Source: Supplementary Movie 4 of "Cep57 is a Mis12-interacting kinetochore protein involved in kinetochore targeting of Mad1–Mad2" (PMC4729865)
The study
The authors work with cultured human cells (HeLa, RPE1 and HEK293T) and ask whether Cep57, a protein known from centrosomes and microtubules, has a role in cell division. They lower its level with siRNA and follow living cells by time-lapse microscopy, next to cells given a control siRNA.

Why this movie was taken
It is the Cep57-siRNA example in RPE1 cells; a separate movie shows the control. Cells were co-transfected with Cep57 siRNA and an H2B-GFP vector for 60 h. H2B-GFP is a tagged histone, so green marks DNA and chromosomes; spindle, kinetochores and cell outline are not labelled. No drug treatment is mentioned for this movie. There is one panel, with 20 frames taken every 3 min. The clock at top right runs from 00:00:00 to 00:57:00 (h:min:s). It counts from the start of the clip and is not stated to be aligned to any cell event. Scale bar (bottom left) 5 µm.

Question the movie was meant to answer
How do the chromosomes behave over time in a cell with reduced Cep57, and what is the timing of any changes in their arrangement?

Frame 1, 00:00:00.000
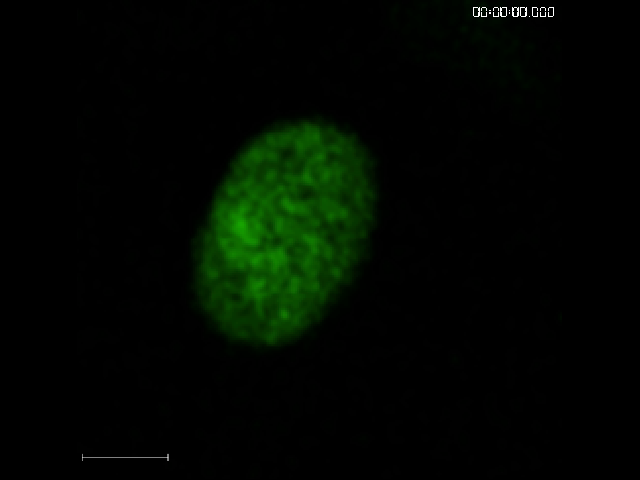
The cell, an RPE1 cell from human retinal epithelium, is still in interphase or at the very start of prophase: its H2B-GFP-marked chromatin fills a smooth oval nucleus about 13 µm long, with a sharp edge that suggests an intact nuclear envelope. The chromatin is mottled, with slightly denser patches between small histone-poor gaps, and no separate chromosome threads can be made out. This coarse texture would fit late G2 or the first condensation, but one frame cannot distinguish that from ordinary interphase heterochromatin.

In a normal division, condensin compacts the chromosomes, the envelope breaks down, and spindle microtubules capture kinetochores and bring the chromosomes to the cell equator. Unattached kinetochores recruit Mad1 and Mad2, which help block APC/C-Cdc20. This spindle assembly checkpoint preserves cohesin and cyclin B until every chromosome is attached, and only then do sister chromatids separate.

The experiment asks whether this sequence, or its timing, depends on Cep57. Losing a centrosome and microtubule protein could disturb the spindle and delay alignment, or weaken the checkpoint and allow early anaphase. Only the DNA is labelled, so spindle and kinetochore behaviour must be inferred from chromosome movements, and the extent of Cep57 depletion in this cell is not visible.

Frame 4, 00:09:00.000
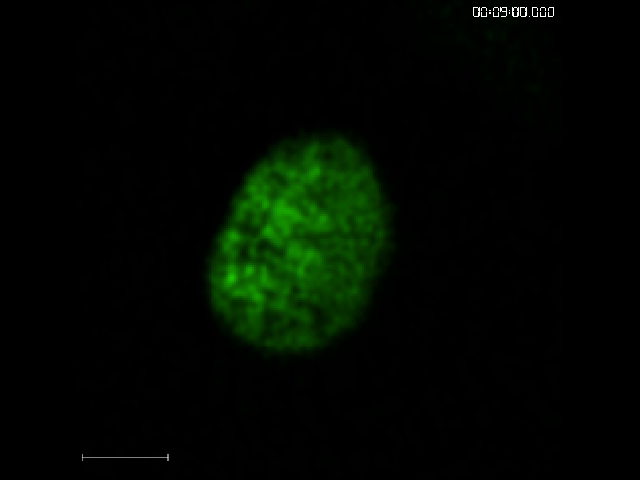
The cell has probably entered prophase and is starting to compact its chromosomes inside a nucleus that is still closed. Over nine minutes the H2B-GFP-marked chromatin gathers into coarser clumps and short strands with wider histone-poor gaps between them. The contrast builds gradually and is clearest in the last frame, which favours condensation over the static interphase heterochromatin left open earlier. The change is uneven: one long side is clumped while the opposite side stays fine-grained, perhaps because the nucleus is tilted relative to the focal plane.

The chromatin keeps its smooth oval boundary, so the envelope has probably not broken down. In other human cells, rising Cdk1 activity drives this stage, and condensin II, already in the nucleus, begins compaction; condensin I gains full access only after breakdown. Spindle microtubules should therefore not yet reach the kinetochores, so nothing here tests how reduced Cep57 affects alignment or the checkpoint.

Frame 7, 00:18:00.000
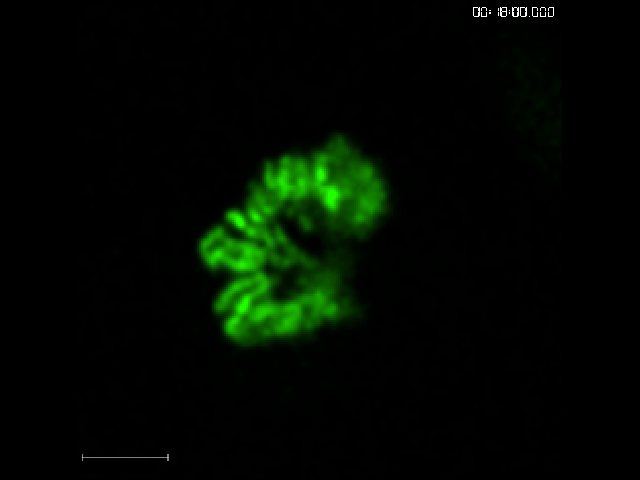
The cell has entered prometaphase: condensation finishes inside the nucleus, then the envelope most likely breaks down between 15 and 18 minutes. At 12 and 15 minutes the H2B-GFP-marked chromatin resolves into threads, still within a nearly oval outline. By 18 minutes that outline is gone and thick, separate chromosome arms form an open ring around a chromatin-poor centre.

Such a quick rearrangement suggests that microtubules have reached the chromosomes. In other RPE1 cells, chromosomes form a ring around the nascent spindle soon after breakdown, with centromeres drawn inward and chromokinesins pushing arms outward. The radially pointing arms here fit that arrangement, so this Cep57-siRNA cell probably still builds a spindle that moves chromosomes early on. The gap in the ring may be real, or those chromosomes may lie out of focus.

Kinetochores are probably still largely unattached, so the checkpoint should be signalling. The interval from here to anaphase will test alignment and checkpoint strength.

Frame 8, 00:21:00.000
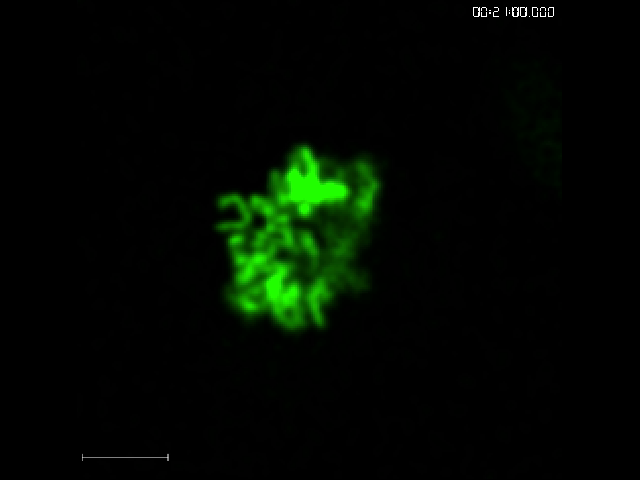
The cell remains in prometaphase and is gathering its chromosomes inward from the ring, probably through its spindle. Within three minutes the ordered ring has broken up: short chromosome pieces now cross much of its formerly chromatin-poor centre, and the area covered by H2B-GFP falls by about a fifth. At the edge, one U-shaped chromosome has its bend facing inward and both arms trailing outward, as expected if microtubules pull on a centromere at the bend while drag or chromokinesins hold the arms back. The overall compaction need not come from microtubules alone: in other RPE1 cells, an actomyosin network left on envelope remnants also contracts and reduces chromosome scattering in the first minutes after breakdown (PMC13258745).

Where the H2B-GFP signal saturates, several chromosomes probably overlap. They could be gathering near a pole or joining an early plate, but without a spindle marker these cannot be told apart. No single plate has formed and no sister sets have separated. Only about three to six minutes after the inferred envelope breakdown, this disorder is normal in RPE1 cells and is not yet evidence of a Cep57 defect.

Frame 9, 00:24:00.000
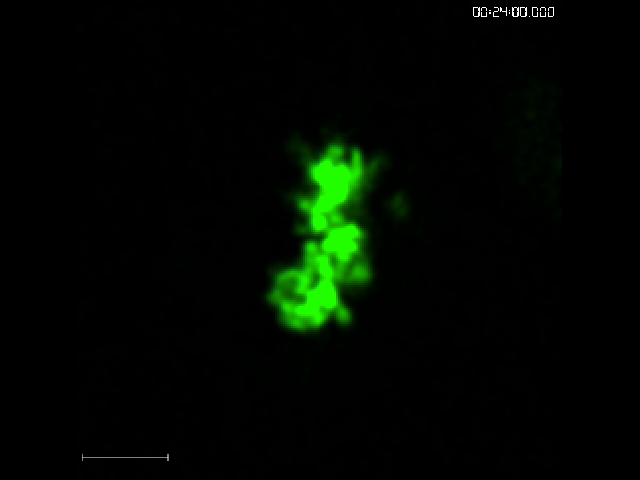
The cell is congressing its chromosomes: within three minutes the scattered group, about 9 µm across, has gathered into an irregular band about 11 µm long and mostly 3 to 4 µm wide. Such a band implies a bipolar spindle with its poles on either side, so this Cep57-siRNA cell can probably still build one and move most chromosomes toward its equator. Rotation of a chromosome ring into edge-on view could add to the narrowing. The dense cluster seen at 21 minutes probably belongs to this band, favouring an early plate over gathering at a pole.

Alignment is incomplete. Chromosomes at one end bulge out as a loop, arms project from both sides, and a faint patch about 2 µm away may be an out-of-focus, uncongressed chromosome. In other human cells, even one unattached kinetochore can sustain checkpoint signalling, so anaphase should wait here. About six to nine minutes after inferred envelope breakdown, nothing yet shows a delay or early separation.

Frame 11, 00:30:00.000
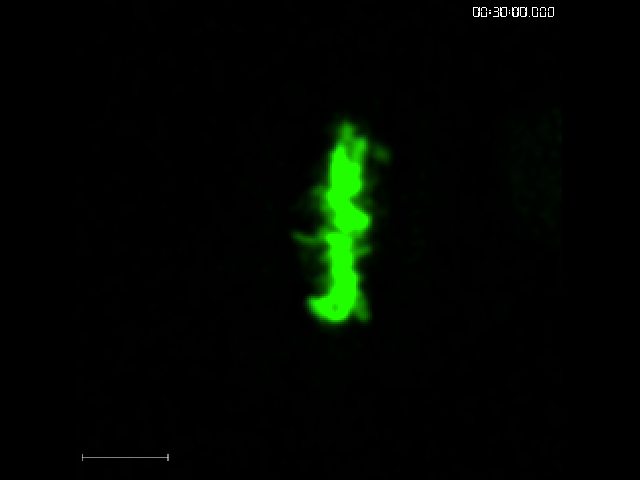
The cell is nearing metaphase: spindle forces are drawing the remaining chromosomes into one plate. The band joins up by 27 minutes, and by 30 it has narrowed from 3 to 4 µm to about 2 µm while staying about 12 µm long. The looped chromosomes at one end fold in progressively, leaving a short hook. This sustained narrowing strengthens the case for a bipolar spindle holding chromosomes between opposing poles, although some rotation into edge-on view could still contribute.

The faint patch beside the band moves closer and nearly reaches the plate's other end, so it is probably a late-congressing chromosome. Its attachment state is unknown, so checkpoint signalling may persist. The thin arm projecting from mid-plate need not be misaligned, because arms can extend poleward while their centromere sits at the equator.

About 12 to 15 minutes after inferred envelope breakdown, alignment shows no obvious delay and sister sets have not separated; whether anaphase waits for the stragglers remains open.

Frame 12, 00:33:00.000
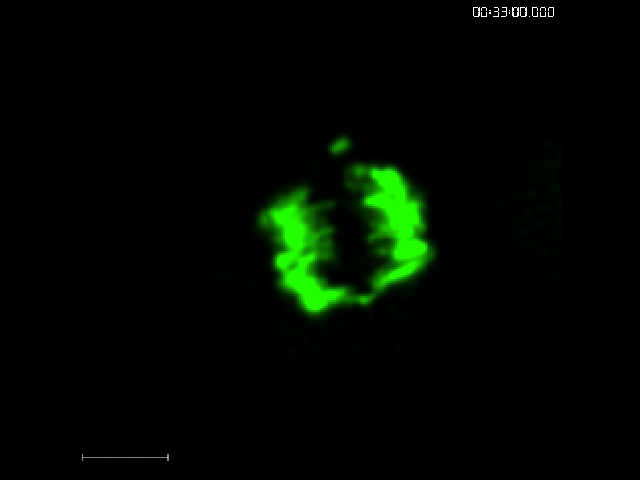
The cell has entered anaphase: between 30 and 33 minutes its plate split into two sister sets now about 6 µm apart. APC/C-Cdc20 has presumably triggered securin and cyclin B destruction, freeing separase to cleave cohesin. Both sets move away from the equator with arms trailing into the gap, which strongly supports a bipolar spindle pulling on centromeres.

Segregation is not clean. A separate fragment about 1 µm long lies near the equator, beyond one end of the sets, and a thin, beaded strand seems to join them at the other end. The fragment may be the earlier straggler, but three-minute sampling cannot prove it. If it was unattached, the checkpoint let anaphase start too early; a merotelic attachment, to both poles, could instead lag without checkpoint failure. The strand may be a chromatin bridge or overlapping long arms.

Anaphase began about 12 to 18 minutes after inferred envelope breakdown. The matching control-siRNA RPE1 cell took roughly 21 to 30 minutes by the same criteria, held a plate for about 12 minutes and separated without a detached fragment. This cell had a continuous plate only from 27 minutes. The difference fits early release, but one cell of each kind cannot show that Cep57 loss caused it.

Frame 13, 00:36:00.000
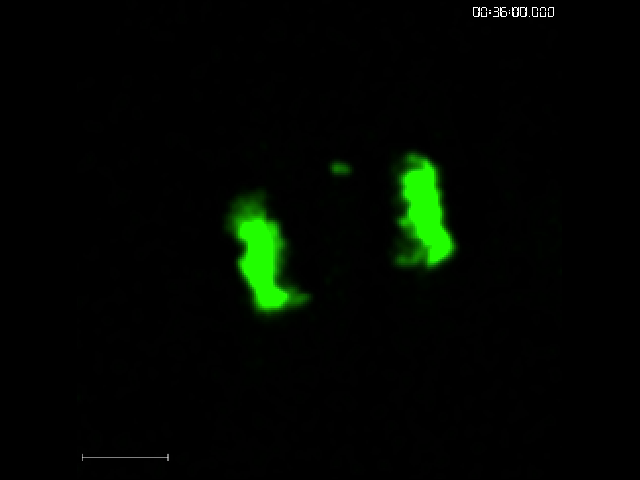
The cell is carrying its sister sets through mid to late anaphase, but one piece of chromatin is left behind. The sets are now about 9.6 µm apart, up from roughly 6, a separation of about 1.2 µm/min. Shortening kinetochore fibres (anaphase A) and sliding midzone microtubules that elongate the spindle (anaphase B) probably both contribute, though unlabelled poles prevent separating them. In the control-siRNA RPE1 cell the sets went from about 6 to 11.5 µm in the equivalent three minutes, so separation here looks slower, although spindle tilt or the exact moment of onset could account for that. Most trailing arms have been drawn in, leaving two denser, shorter bars.

The strand joining the sets has parted, leaving short tails facing each other. This favours overlapping long arms or a bridge resolved by residual decatenation over a persistent chromatin bridge; histone-free threads would be invisible.

The fragment remains within about 1 µm of the midpoint between the sets and shifts about 1.5 µm toward the spindle axis without following either set. This confirms lagging and fits merotelic attachment, although an unattached chromatid or acentric piece could behave similarly. It appears dimmer, perhaps from defocus. Lagging alone does not establish checkpoint failure or a Cep57 effect.

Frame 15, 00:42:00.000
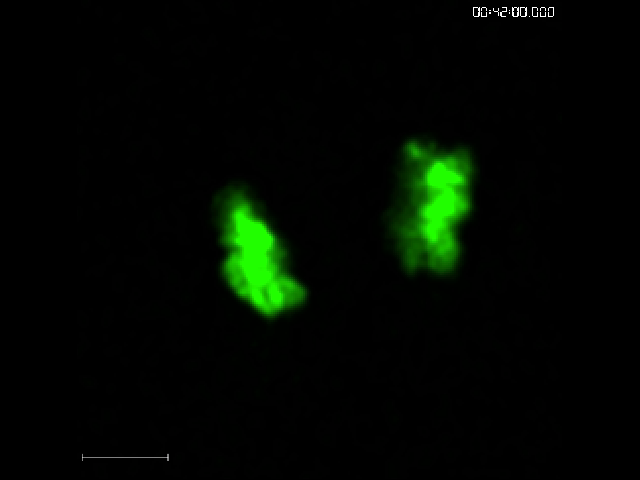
The cell is probably passing from late anaphase into early telophase, as the spindle almost stops separating its sister sets and their chromatin starts to loosen. The sets were about 10 µm apart at 36 and 39 minutes and are only slightly farther apart at 42, so the fast poleward phase is essentially over. Between 39 and 42 minutes, both compact bars become broader and less saturated with H2B-GFP; short arms and gaps appear at one end of one set, and the other spreads toward the equator. In other human cells, Cdk1 loss and PP1/PP2A phosphatases drive decondensation and envelope reassembly at this stage, but tilting or defocus could also produce this spreading.

The lagging fragment is gone from the equator by 39 minutes, when a small projection reaches from the nearer set on the fragment's side. It may have rejoined that set, as many merotelic chromatids eventually do, or left the focal plane. No separate micronucleus is visible, but missegregation cannot be excluded.

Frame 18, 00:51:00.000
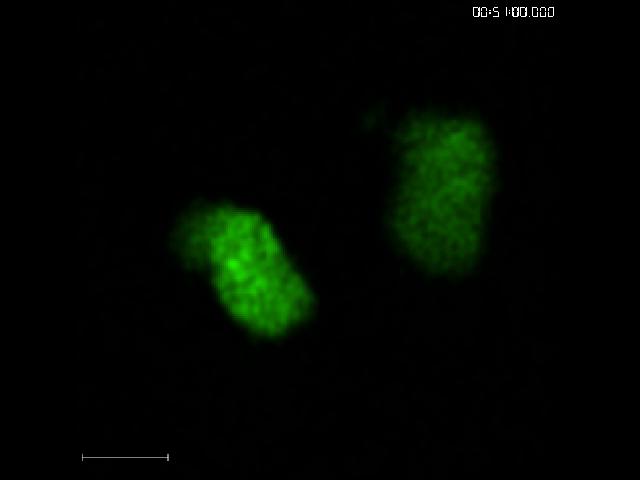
The cell is in telophase, unpacking its sister chromosome sets into two daughter nuclei. Both compact bars loosen into coarse chromatin strands by 45 minutes, swell by 48, and become finer-grained, smoother-edged nuclei by 51, about 8 to 10 µm long. This steady progression in both sets favours real decondensation over the tilt or defocus considered earlier. Dispersal of H2B-GFP through a larger volume would dim it, though the fainter nucleus is probably also partly out of focus. In other human cells, envelope membranes seal around chromatin at this stage, and nuclear import then drives swelling; the smoother edges fit this but do not show the envelope. The nuclei have drifted only to about 12 µm apart.

One nucleus keeps a dim lobe at one end. Beside the other, the equator-facing projection fades and a very faint patch appears just outside by 51 minutes. The lagging fragment may be forming a micronucleus there, so its rejoining is less certain, but the signal is too weak to confirm this.

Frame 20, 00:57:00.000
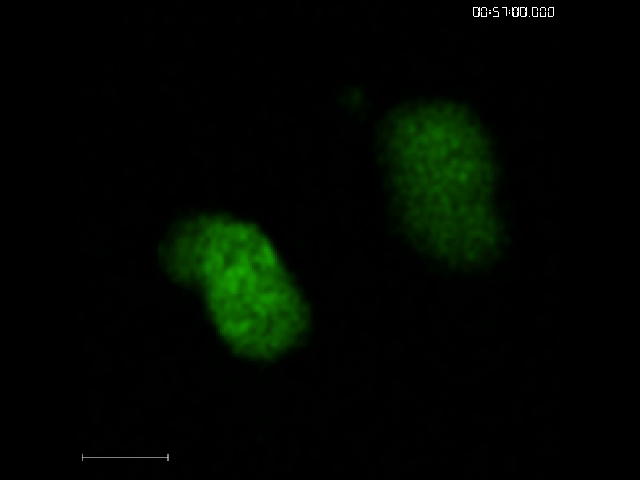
The daughter nuclei are still expanding in late telophase or early G1, more slowly than before, while a small piece of chromatin stays outside one of them. Both nuclei broaden and round slightly, their H2B-GFP dims and their chromatin becomes more even, as expected if decondensation continues, perhaps with some bleaching or focus drift. The dim lobe enlarges but remains continuous with its nucleus, suggesting a lobed nucleus rather than a second micronucleus. The nuclei are now about 13 µm apart; cytokinesis cannot be judged without a cell outline.

The faint patch beside the other nucleus persists through 54 and 57 minutes, about 1.2 µm across and separated from it by a gap of about 1.3 µm. It becomes clearer while both nuclei dim, so it is a real body, perhaps moving into focus. This makes a micronucleus more likely and complete rejoining of the lagging fragment less so, although the link between them is still inferred.

Overall, this Cep57-siRNA cell aligned most chromosomes, entered anaphase sooner after breakdown than the control cell (about 12–18 against 21–30 minutes) and segregated imperfectly. That fits a weakened checkpoint, but merotelic attachment could cause the same lagging. An independent study of Cep57-depleted human cells found early centriole disengagement and segregation errors without premature anaphase (PMC6389942), so a centrosome route remains open.

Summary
A dividing cell compacts its chromosomes, attaches them to a bipolar spindle, and should hold sister chromatids together until the checkpoint registers kinetochore attachment. In this Cep57-siRNA RPE1 cell, H2B-GFP shows chromatin coarsening inside a closed nucleus from 0 to 15 min. The envelope probably breaks down between 15 and 18 min, when chromosome arms form an open ring. Chromosomes scatter at 21 min, gather into a band by 24, and form a plate about 2 µm wide by 30. This implies a working bipolar spindle, with capture and congression largely intact. Sister sets separate between 30 and 33 min, presumably after APC/C-Cdc20 activates separase, and are about 10 µm apart by 36. A fragment lags near the equator at 33 and 36 min. The sets start loosening at 42 min and become two smooth-edged nuclei by 51. At 57 min one nucleus is lobed, and a chromatin patch about 1.2 µm across lies detached beside the other.

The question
The movie answers this well for sequence and timing: inferred envelope breakdown at 15–18 min, band at 24, near-complete plate at 30, sister separation by 33. Anaphase therefore began about 12–18 min after breakdown. In the matching control-siRNA RPE1 movie, the same steps took roughly 21–30 min, the plate was held for about 12 min, and no fragment was left behind. Both cells aligned most chromosomes on a similar schedule, so what is shortened here is mainly the time spent on the plate. A probable straggler and a hooked plate end remained at 30 min, so anaphase may have begun before full alignment, which fits a weakened checkpoint. Merotelic attachment or ordinary variation could look the same. Independent work on Cep57-depleted human cells found early centriole disengagement and segregation errors but no premature anaphase (PMC6389942), so the mechanism is disputed. One cell of each kind cannot show that Cep57 loss is the cause; that needs many cells, rescue and kinetochore and centriole markers.

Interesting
First, the straggler at 24–30 min, the laggard at 33–36 and the patch at 51–57 may be one chromosome that becomes a micronucleus. Between the last two, a projection on the nearer set at 39–48 min could be the same piece, touching that set before being left outside. Confidence in the lag and the final patch is good; in the link, low to moderate. Faster three-dimensional imaging with CENP-A and lamin B1 markers would trace it and separate a whole chromosome from an acentric piece.

Second, one daughter nucleus has a dim lobe, distinct by 48 min and probably traceable to a dimmer end of its chromosome set from 36. Chromosomes left spread along the set may have been enclosed unevenly, or the lobe may simply lie out of focus. The lobe is clear; its cause is uncertain, and the control's young daughter nuclei are also bean-shaped or notched, so it is not evidence of a Cep57 effect. Z-stacks with a lamin marker, followed into G1 beside controls, would test this.

Third, a thin strand seems to join the sister sets at 33 min and has parted by 36. It could be overlapping long arms or a bridge resolved by topoisomerase II. Confidence is low. Imaging PICH and BLM, which coat ultrafine bridges, would distinguish these and reveal histone-free threads.

